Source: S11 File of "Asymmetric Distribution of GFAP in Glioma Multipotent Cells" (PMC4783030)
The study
The authors use mGb4, a clonal multipotent cell line derived from a human glioblastoma, and follow GFAP during mitosis by immunofluorescence and live imaging. They measure how evenly fluorescence is shared between sibling cells.

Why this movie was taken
It is one of two movies made to look at GFAP and the Golgi apparatus together in living dividing cells. mGb4 cells were transfected with human GFAP fused to EGFP (green; which isoform or construct is not stated for this movie) and a monomeric DsRed targeted to the Golgi (red), and imaged after 48 h on poly-D-lysine/laminin-coated glass. No nuclear marker is mentioned for this movie. Time-lapse confocal, 40x oil objective; z-planes 0.5–1 µm apart, merged into one projection. Single panel, 24 frames; the printed clock runs from 0 to about 1 h 57 min, so about 5 min per frame if evenly spaced. Scale bar 10 µm.

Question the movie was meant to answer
How are GFAP-EGFP and the Golgi marker distributed as a cell divides, and are their distributions related?

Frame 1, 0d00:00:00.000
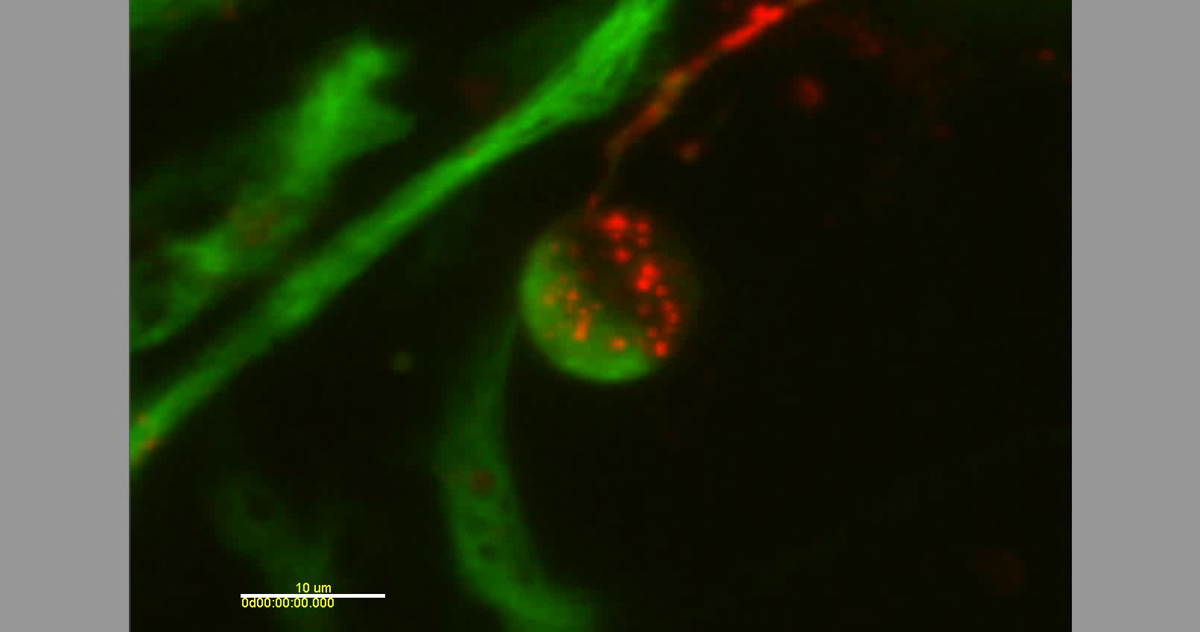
The rounded cell is a glioblastoma-derived mGb4 cell that is probably already in mitosis, with GFAP and Golgi both rearranged for division. GFAP is an intermediate filament protein: in interphase it assembles into a long-lived network that supports the cell body and processes, as in the elongated neighbours, whose GFAP-EGFP runs in bundles along their length. In other cells, mitotic kinases phosphorylate GFAP and loosen its filaments, while the Golgi ribbon breaks into fragments and vesicles that are shared between daughters and rebuilt. The movie asks whether the two are shared evenly, and whether their distributions are related.

The cell is about 12 µm across, and its Golgi marker lies in many separate puncta, as expected of a mitotically dispersed Golgi. GFAP-EGFP is already lopsided, filling a crescent along one side with no filaments resolved, though a merged projection could blur them. Golgi puncta occur in the GFAP-rich side too, but the brightest lie on the GFAP-poor side, so the two overlap only partly. A dark zone between them probably holds the chromosomes or spindle; without a DNA marker the stage is uncertain, but no furrow is visible. A thin Golgi-marker-bearing strand reaches the cell's edge, perhaps a process retained during rounding or one from a neighbour.

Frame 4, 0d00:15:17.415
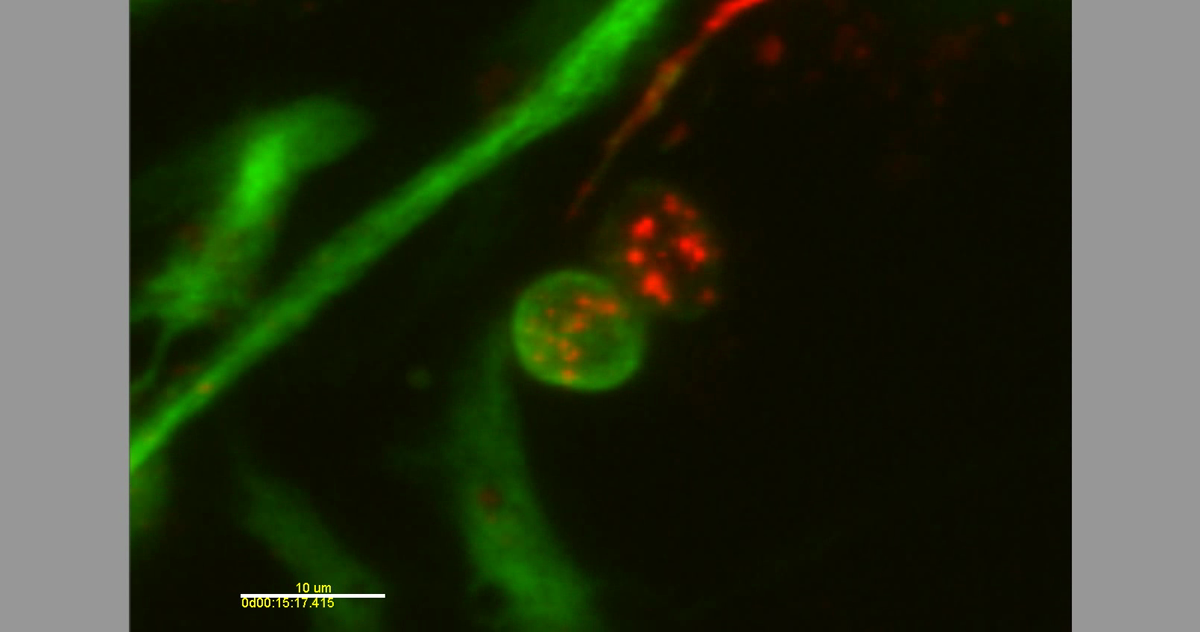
The cell has divided, and the GFAP asymmetry seen before the split has become unequal inheritance. It elongated by about 5 minutes, as in anaphase, and by 10 minutes was two rounded daughters, though a thin bridge could still join them unseen. The division axis ran from the GFAP-rich to the GFAP-poor side, so the dark zone was probably the metaphase plate, seen edge-on.

Roughly four fifths of the GFAP-EGFP signal went to one daughter, strongest along its rim, leaving its sister a faint haze. Freely diffusing subunits should have evened out before the furrow closed, as free EGFP does in this study's control recording, so GFAP probably stayed assembled or anchored on one side. In another astrocytoma line, GFAP filaments also move to the cell periphery in mitosis (PMC6744490). Golgi puncta entered both daughters, with about 60–65% of the marker in the GFAP-poor one, so Golgi partitioning does not simply follow GFAP. There, puncta became fewer and larger between 10 and 15 minutes, probably as fragments cluster or fuse during early Golgi rebuilding.

The Golgi-marked strand no longer touches either daughter, making a neighbour's process somewhat likelier.

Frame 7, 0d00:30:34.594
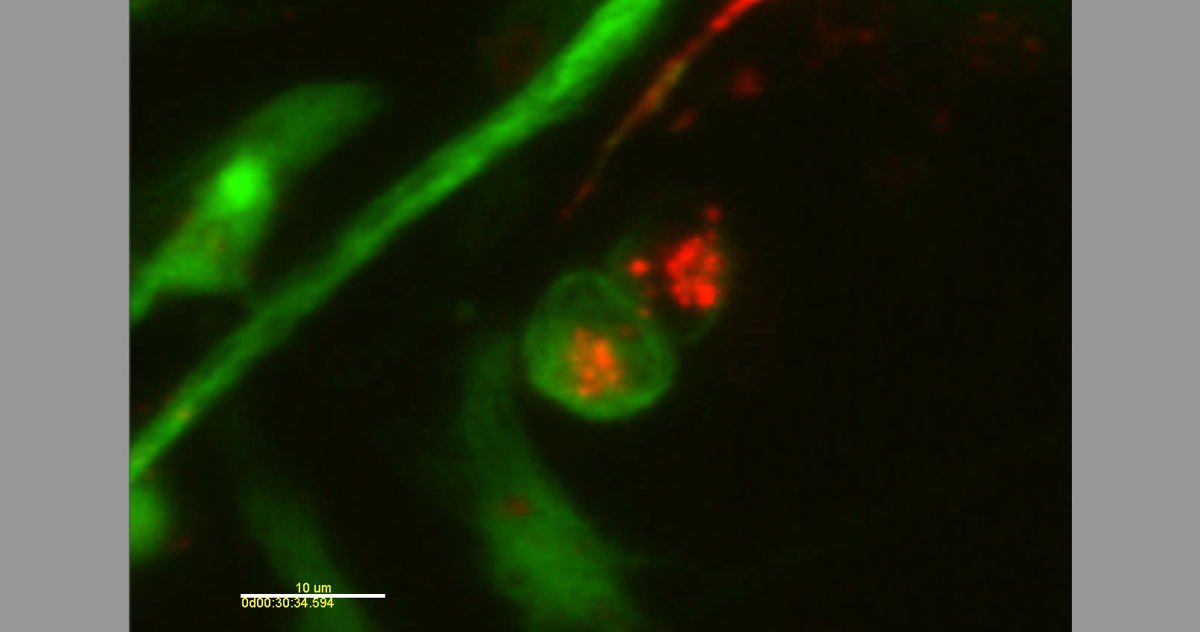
Both daughters are gathering their scattered Golgi pieces back into one compact cluster, as expected on exit from mitosis. In the GFAP-rich daughter the puncta formed two groups by 20 minutes, one near the sister and one on the far side, and by 25 minutes a single cluster remained. In other mammalian cells, telophase Golgi often forms such twin clusters, near the centrosome and near the bridge, which later join; dynein probably hauls the pieces along microtubules here too. The GFAP-poor daughter gathers its brighter share on a similar schedule, with a few puncta left near its sister, so abundant GFAP is not needed for the clustering.

The GFAP imbalance persists: the rich daughter keeps its GFAP-EGFP strongest at the rim, while its sister shows only a faint outline. This argues against late equalization through any remaining bridge. The rich daughter is losing its roundness and bulging next to its sister, probably as its cortex relaxes, but no interphase-like bundles have re-formed.

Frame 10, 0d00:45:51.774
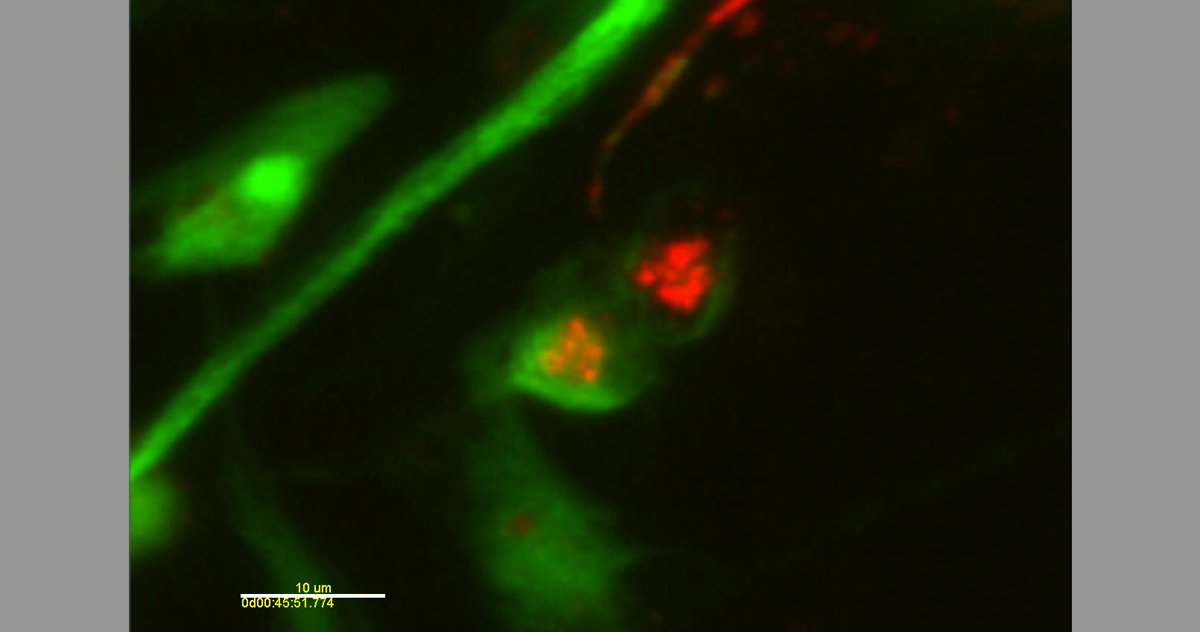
The GFAP-rich daughter is polarizing as it leaves mitosis. Its rim of GFAP-EGFP gives way, mainly after 35 minutes, to a dense band on the side away from its sister, drawn into a blunt corner by 45 minutes. The half facing the sister dims, probably because the nucleus re-forms there and pushes cytoplasm and filaments aside, though thinning as the cell spreads could also contribute. In a companion recording from this study where nuclei are visible, GFAP likewise gathers on the side of the nucleus away from the sister.

The corner may be an early process. By 46 minutes a very faint GFAP strand, some 14 µm long, runs outward from it past the frayed tip of the dim neighbour, so either cell could own it; that neighbour's process has also shifted and faded.

GFAP now crowds around this daughter's Golgi cluster, probably because both are packed into the same cytoplasm beside the nucleus. In the GFAP-poor sister, the last sizeable satellite joins the main cluster by about 40 minutes, so Golgi regathering again proceeds with little GFAP. The sister's GFAP outline stays faint, with no sign that the inherited imbalance is being corrected.

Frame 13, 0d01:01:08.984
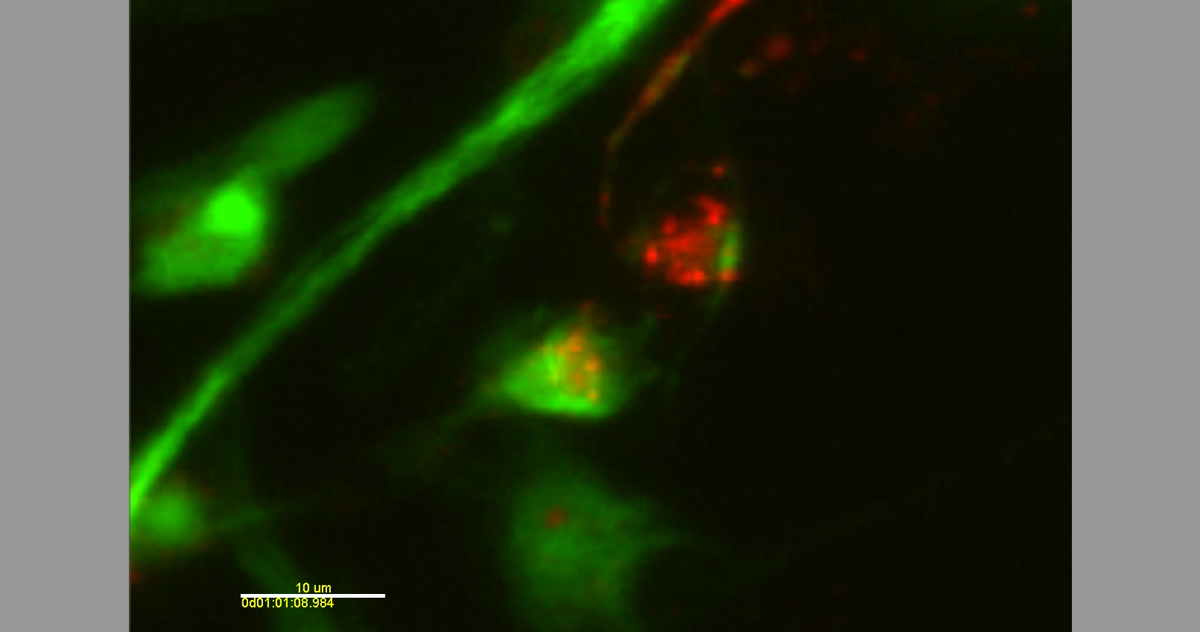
Both daughters are leaving their rounded post-mitotic state, and GFAP is reorganizing in each. The GFAP-rich cell draws its corner into a taper by about 50 minutes, with a faint strand continuing beyond it. That favours an early process, although a neighbour's process could still underlie it. Its GFAP packs densely around the Golgi, while the dim, rounded half facing its sister gives way to faint wisps, so the cell is probably spreading and remodelling its network.

In the GFAP-poor sister, GFAP-EGFP gathers from about 50 minutes into a short streak along the outer edge of the Golgi, with a fainter strand trailing back toward the other daughter. Probably its small inheritance is bundling or assembling locally; new synthesis is possible but not needed. The sister remains far poorer in GFAP.

Its compact Golgi also loosens into separate pieces, probably as the cell flattens and the stacks spread around the nucleus. The two Golgi clusters move from roughly 9 to 12 µm apart, as expected of sisters separating.

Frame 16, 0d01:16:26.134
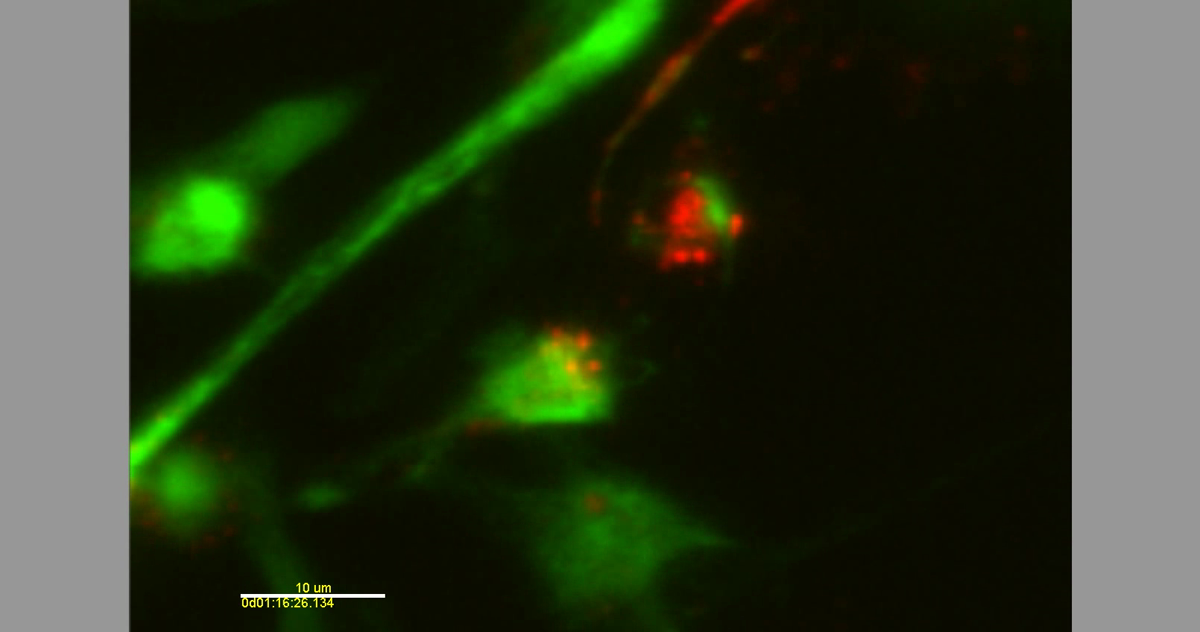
The GFAP-rich daughter appears to be building a process. Its taper now narrows into a GFAP-EGFP strand reaching several micrometres from the body, and a faint Golgi-marked spot along it shifts a few micrometres toward the body after about 66 minutes, perhaps membrane carried inward on microtubules. A GFAP patch at the strand's far end separates from the small rounded neighbour, so it could be this process's tip or the neighbour's retracting one.

In the body, GFAP spreads into a blockier mass while the Golgi pieces end up at the edge facing the sister, some of them outside the densest GFAP. That weakens the earlier impression of tight co-packing.

In the GFAP-poor sister, the Golgi does not keep loosening, as I suggested; from about 71 minutes much of it draws into a denser mass with a few satellites. GFAP there stays a short streak, now thicker and flanked by Golgi pieces, while the strand trailing toward the other daughter fades. The inherited imbalance persists.

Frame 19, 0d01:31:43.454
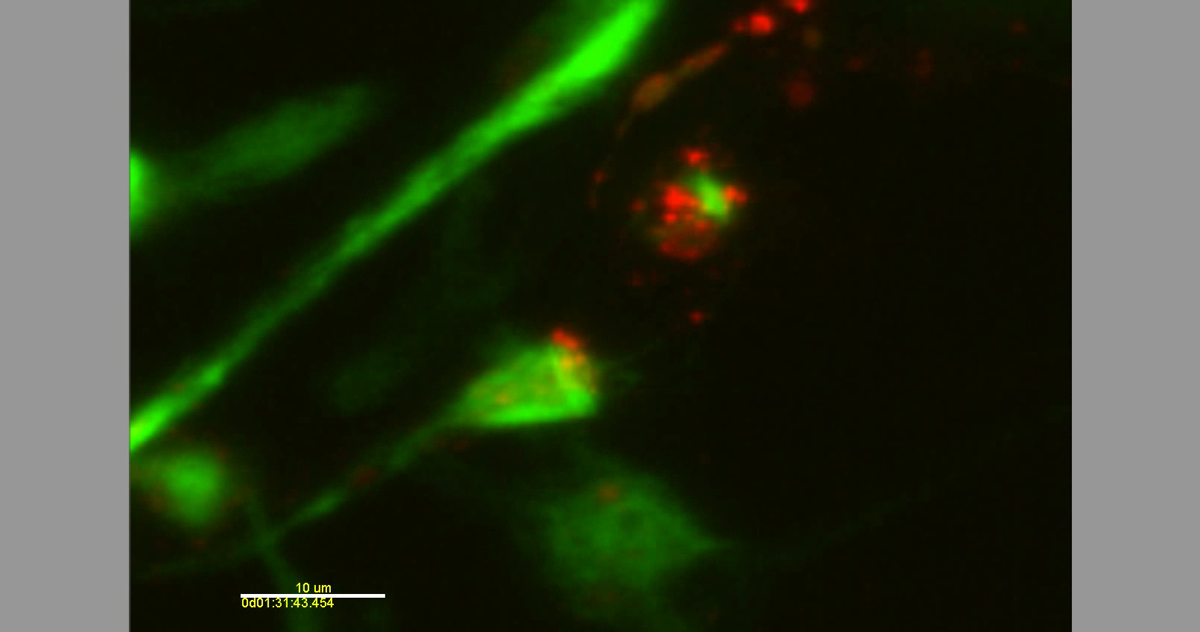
The GFAP-rich daughter is consolidating its process. Its body narrows into a cone, and by about 87 minutes GFAP-EGFP runs almost unbroken into the strand, reaching the once-separate far patch. That patch therefore probably belongs to this process, roughly 15 µm long. Filaments are probably aligning along its axis. A faint strand already ran along much the same line before 60 minutes, so GFAP filling an existing thin process is somewhat likelier than growth of a new one. The Golgi gathers into a cap at the opposite end, facing the sister, so most of it does not follow GFAP into the process; only faint spots lie along it.

In the GFAP-poor sister, the denser Golgi seen near 76 minutes was transient: it spreads into branched pieces by 87 minutes, then into puncta with outlying satellites, probably motile fragments or carriers. The GFAP streak shortens into a brighter patch among the Golgi pieces, with a faint GFAP loop about 5 µm across still attached to it. The loop may pass round part of the nucleus, and the patch may grow as filaments are drawn in along it. The two markers are thus neighbours in both sisters, but still not shared in proportion.

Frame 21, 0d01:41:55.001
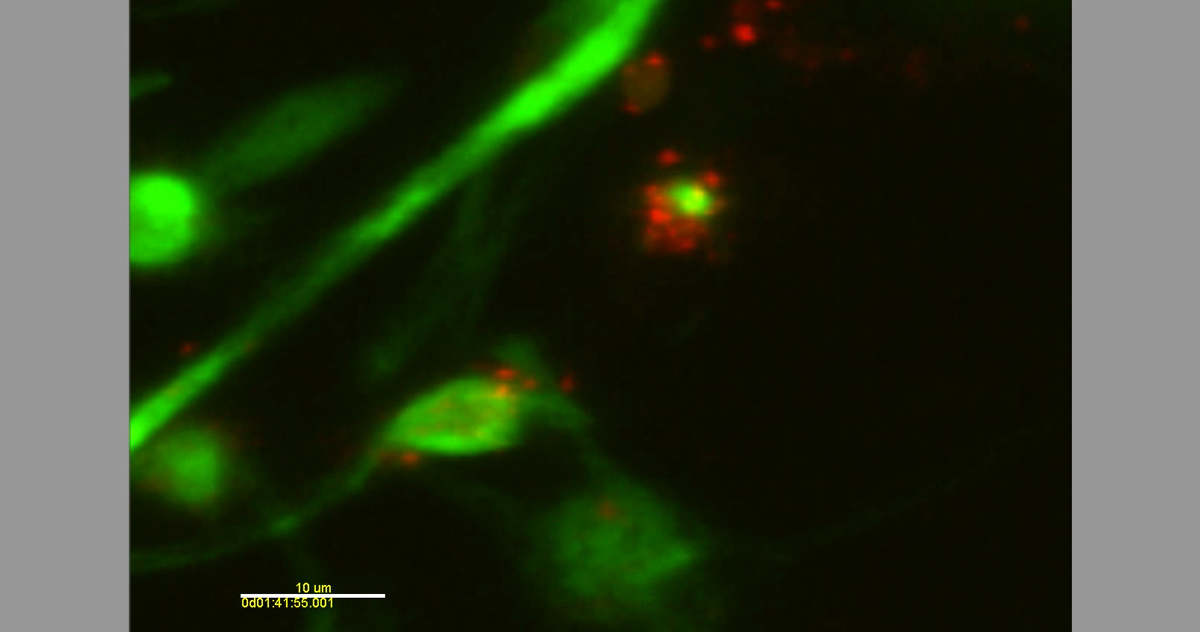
The GFAP-rich daughter is now moving, with its body sliding along its own process and away from its sister. It shifts about 5–6 µm in 10 minutes at a fairly steady pace while the long neighbour stays put, so drift cannot explain it. The cone becomes a spindle with a short, tapered rear. A curved GFAP-EGFP extension comes into view behind it, but this runs on into the dim neighbour, so it is more likely that cell's process than a trailing process of the daughter. Actomyosin and microtubule motors probably move the body; in other glioma cells both contribute, in proportions that differ between lines (PMC3972233). GFAP may brace its shape. The leading strand can now be followed nearly 20 µm, though a neighbour's process crosses it.

This daughter's Golgi cap breaks into pieces that mostly trail at the sister-facing end. One spot moves along the leading process toward the oncoming body, ending at its base.

The GFAP-poor sister moves little. Its faint GFAP loop collapses as the patch becomes a compact spot about 2 µm wide, as if filaments were gathered in, while its Golgi pieces draw in beside it and distant satellites disappear. The GFAP imbalance therefore outlasts considerable remodelling.

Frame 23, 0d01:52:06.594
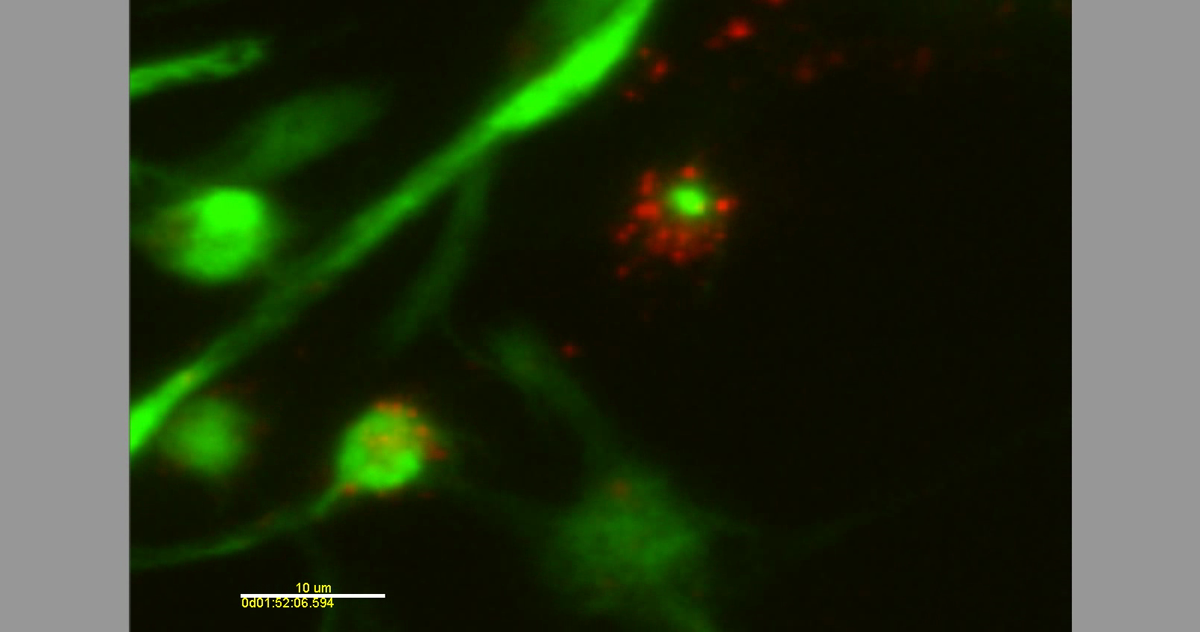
The GFAP-rich daughter keeps migrating along its leading process. Its body advances about another 6 µm at much the same pace, opening the gap to its sister from about 22 to 28 µm. Its GFAP-dense body also shortens from a spindle nearly 10 µm long to a rounded form about 6 µm across, probably because its rear is pulled in by actomyosin contraction as attachments release; with no membrane or nuclear marker, GFAP-poor parts of the cell could lie unseen outside it. The curved GFAP extension stays behind as the body pulls clear, still joined to the dim neighbour, so it was that cell's process.

The moving daughter's Golgi puncta largely rim its rear, with one at the base of the leading process. In scratch wounds the Golgi turns to lie ahead of the nucleus, but in cells on narrow adhesive lines it tends to sit behind (reviewed in PMC8963884). A cell following a single thin process may resemble the second case, though its nucleus cannot be placed here.

In the GFAP-poor sister, GFAP remains a compact spot about 2–3 µm wide, while the Golgi spreads again into separate puncta around it. Its Golgi is therefore rearranging while GFAP holds still, more evidence that the two are not tightly coupled. The inherited GFAP imbalance persists.

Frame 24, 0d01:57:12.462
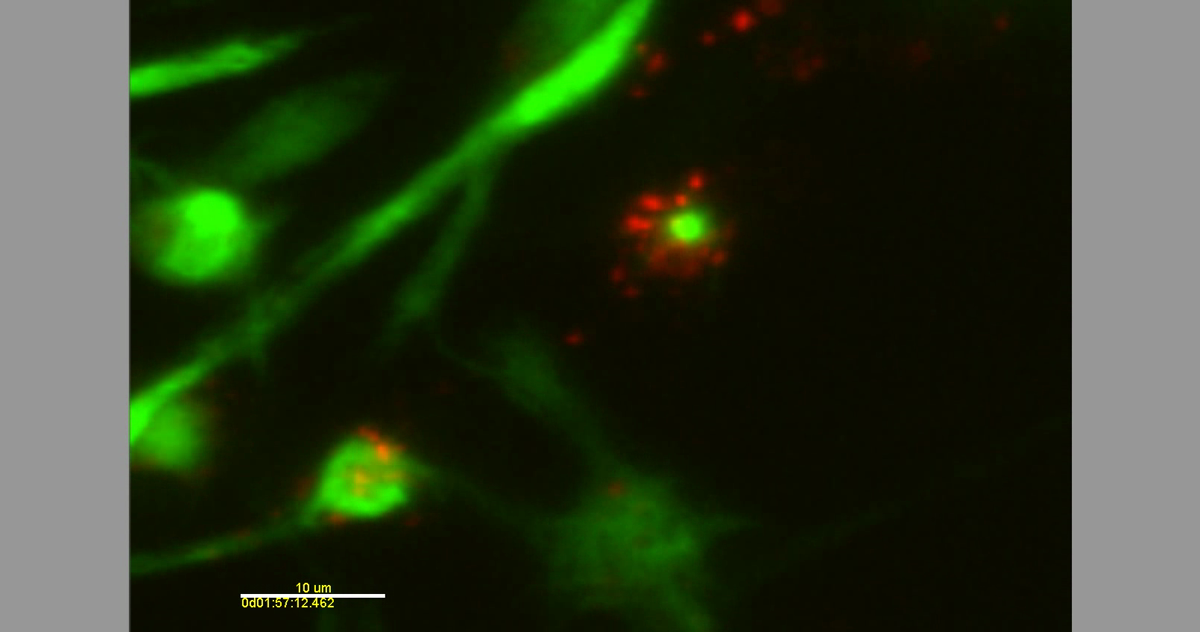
The GFAP-rich daughter is still migrating along its leading process, advancing another 2–3 µm at the earlier pace. Its rounded body draws into a teardrop pointing into that process, as if traction there is pulling it forward. GFAP-EGFP now forms a thick, uneven rim around a dimmer centre holding Golgi puncta, while the brightest Golgi pieces stay at the rear and faint ones lie near the process base. The dim neighbour's curved process is now clearly apart from the body. A different, thin GFAP strand links the body's rear to that neighbour; it could be a short trailing tail of the daughter or a fine branch of the neighbour that the body has slid along.

In the GFAP-poor sister, the compact GFAP spot shifts about 2 µm, more than the surrounding Golgi does, while the Golgi puncta stay scattered, more of the bright ones now to one side. The spot, still until now, is therefore mobile, perhaps carried on microtubules or by nuclear movement.

The unequal GFAP inheritance lasts to the movie's end. Golgi entered both daughters and re-formed independently of GFAP abundance, though one division cannot show how general this is.

